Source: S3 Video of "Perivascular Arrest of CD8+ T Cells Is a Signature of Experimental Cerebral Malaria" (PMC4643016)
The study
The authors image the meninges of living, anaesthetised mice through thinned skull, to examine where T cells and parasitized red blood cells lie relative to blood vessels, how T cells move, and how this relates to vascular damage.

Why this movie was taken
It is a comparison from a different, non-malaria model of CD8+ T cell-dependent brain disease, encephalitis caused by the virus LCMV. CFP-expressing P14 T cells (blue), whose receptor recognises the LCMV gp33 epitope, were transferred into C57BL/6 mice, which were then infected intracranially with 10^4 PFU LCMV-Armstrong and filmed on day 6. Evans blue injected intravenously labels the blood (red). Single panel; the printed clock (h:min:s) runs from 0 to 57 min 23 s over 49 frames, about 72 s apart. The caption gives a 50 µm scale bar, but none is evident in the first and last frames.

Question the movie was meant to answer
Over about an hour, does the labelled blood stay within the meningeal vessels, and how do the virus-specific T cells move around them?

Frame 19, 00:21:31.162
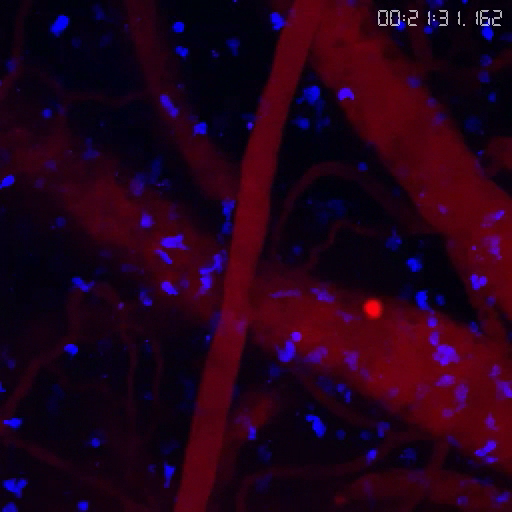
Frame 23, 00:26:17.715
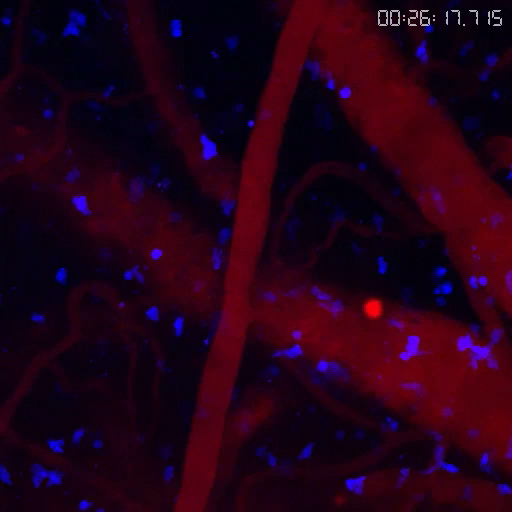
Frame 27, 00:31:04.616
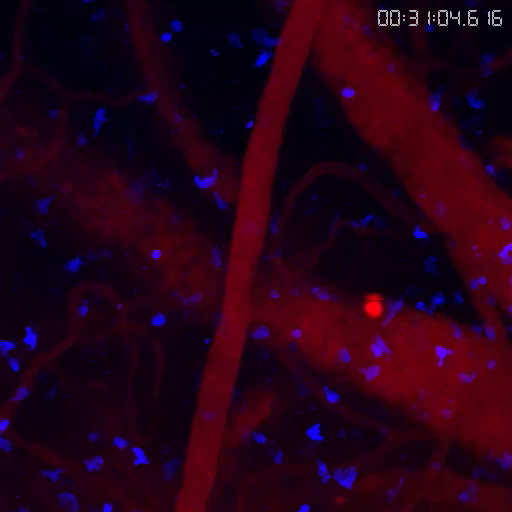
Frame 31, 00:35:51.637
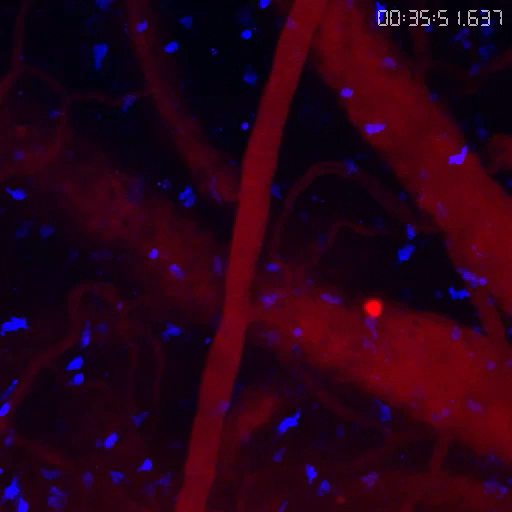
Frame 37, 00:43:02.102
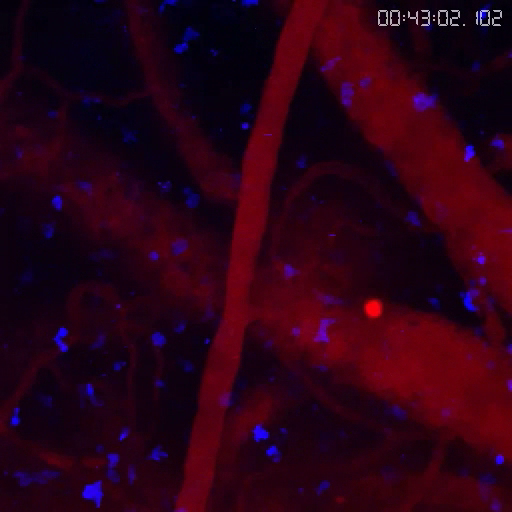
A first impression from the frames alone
Motile cells round up and stop over vessels for many minutes, longer than the hold my summary called the longest. Seen: an irregular cell over the left vessel becomes small and round at about 26 min and remains at that spot until about 51 min, gradually dimming while others pass. A cell on the broad right vessel first creeps, then rounds and holds from about 21 min to at least 37 min. This contradicts my summary that the longest clear hold had dispersed by 21 min. Inference: rounding with loss of shape change differs from the actively reshaping holds and could be adhesion arrest, pre-division rounding, an immune synapse or cell death. No clear division follows in the supplied frames.

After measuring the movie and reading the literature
Virus-specific T cells round up and stay put
In the inflamed lining of one mouse brain, at least seven crawling virus-specific T cells were seen to stop, pull in to small compact shapes and slowly dim, two of them for about half an hour, but the movie cannot say whether they were engaged with a target, dying or harmed by imaging.

The cause of what follows is untested: the film carries no death, calcium, antigen or depth signal.

The first reader's observation itself holds, for both cells named. In this film of LCMV-infected mouse meninges, two crawling blue T cells stop, become small and round, and stay put while dimming. The cell over the hazy left vessel is irregular in frames 21-22 and a smooth disc at frame 23. It then moves mostly under 1 px per frame and is still faintly visible, slightly shifted, at the end. The cell over the broad right vessel crawls in at 7-10 px per frame, stops at frame 19, rounds by frames 22-23 and is there at frame 49, about 36 min later. Whole-frame drift is under 1 px and neither spot held the object beforehand, so drift, debris or a succession of cells will not explain them.

The sequence is not confined to these two or to vessels. Of 14 further static objects that I picked and inspected, 5 clearly show it, one of them over dark tissue. None of the 7 was seen to restart, but one other round cell held for eight frames and then left, so rounding is not always final.

What it means is less clear. A small dot appears beside the second cell from frame 43-44; a neighbour is likely, but a fragment or daughter is possible. Evans blue, an imperfect readout of membrane leakage, shows no clear gain. Fading does not settle the matter. Overall, static and motile cells do not differ significantly, and static irregular cells fade like round ones; but in brightness-matched windows static cells fade about twice as fast (not tested), and one lasting speck and the reversible cell barely fade, which simple bleaching does not predict. Object number and movement fall over the hour, so damage or decline of the preparation may contribute. Static cells in the malaria films do not fade, but carry another fluorophore.

I favour ordinary arrest of effector T cells, about 45%, with death at about 32%. A link to antigen is inference.

The source paper reports arrest in malaria, but in the passages read uses this LCMV film only for haemorrhage (S2 Fig). The nearest paper I opened, PMC5131904, shows antigen-dependent arrest and division on brain vessels in malaria. What remains new is only the stop, round and dim sequence in LCMV, in one movie; the two closest LCMV papers could not be opened. A death reporter and a calcium reporter in the same cells would decide it.

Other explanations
1. Dying T cells (about 32%). FOR: compact smooth ball, area shrinking at fixed threshold, dimming, no restart seen in 7 of 7; flux-matched static cells fade faster; tiny specks near cell 1 at frames 20-28 and a small dot beside cell 2 from frame 43-44 could be fragments. AGAINST: those specks already exist before cell 1 rounds and the dot may be a neighbour; no Evans blue uptake (weak, dye may not reach the cell and vessels are red behind it); shrinkage partly follows dimming; no death marker.
2. Imaging damage or preparation decline (about 12%; could underlie either). FOR: object count 97 to 50 and frame-to-frame change 8.4 to about 2.9 over the hour. AGAINST: stop-and-round events already begin in frames 8-15 and cells still move late; the paper states low laser power.
3. Adhesion inside the vessel lumen (about 5%). The projection cannot separate lumen from wall. AGAINST: at least one same event over dark tissue.
4. Pre-division rounding (about 6%). FOR: PMC5131904 states CTL division can be advanced in infected meninges; late dot beside cell 2. AGAINST: no daughter pair in cell 1, and 25 frames of hold in cell 2 before any second dot.
5. Chance succession of cells or fixed debris: rejected for the two main cells.

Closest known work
NEAREST OPENED: PMC5131904: mCerulean OT-I cells arrest, crawl and divide on brain vessels in malaria, dependent on peptide-MHC I; cites Kang 2011 for division in virally infected meninges. Same: CD8 T cell arrest at brain vessels. Differs: malaria, and no rounding-and-dimming sequence in the passages read. What is left as new is only the description of that sequence in LCMV meninges.
PMC4643016 (source, read in parts): same meninges and method, arrested perivascular T cells in malaria.
PMC3063765 (opened): effector CD8 T cells slow and arrest by antigen-independent and antigen-dependent steps at Listeria foci in spleen.
PMC5595162 (opened): meningeal imaging methods; no match found.
PMC3135345 (Kang 2011) and PMC2702264 (Kim 2009), closest LCMV-meninges papers: tried, not in the open collection, so prior description is untested.

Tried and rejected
Drift (0.8 px or less). Different cells occupying one spot. Objects present from the start. Doubled shapes at frames 37 and 39 as division: single frame only; the late dot beside cell 2 is unresolved. Fading as a signature specific to rounding: not established; overall comparison not significant, flux-matched comparison points the other way. Red dye uptake as a death readout: none found, weak test; the bright red body was sampled at a wrong coordinate there and is not used, the red-positive specks serve as control. Restriction to vessels: not supported. S4/S6 static cells as bleaching control: no fade but a different fluorophore, inconclusive.

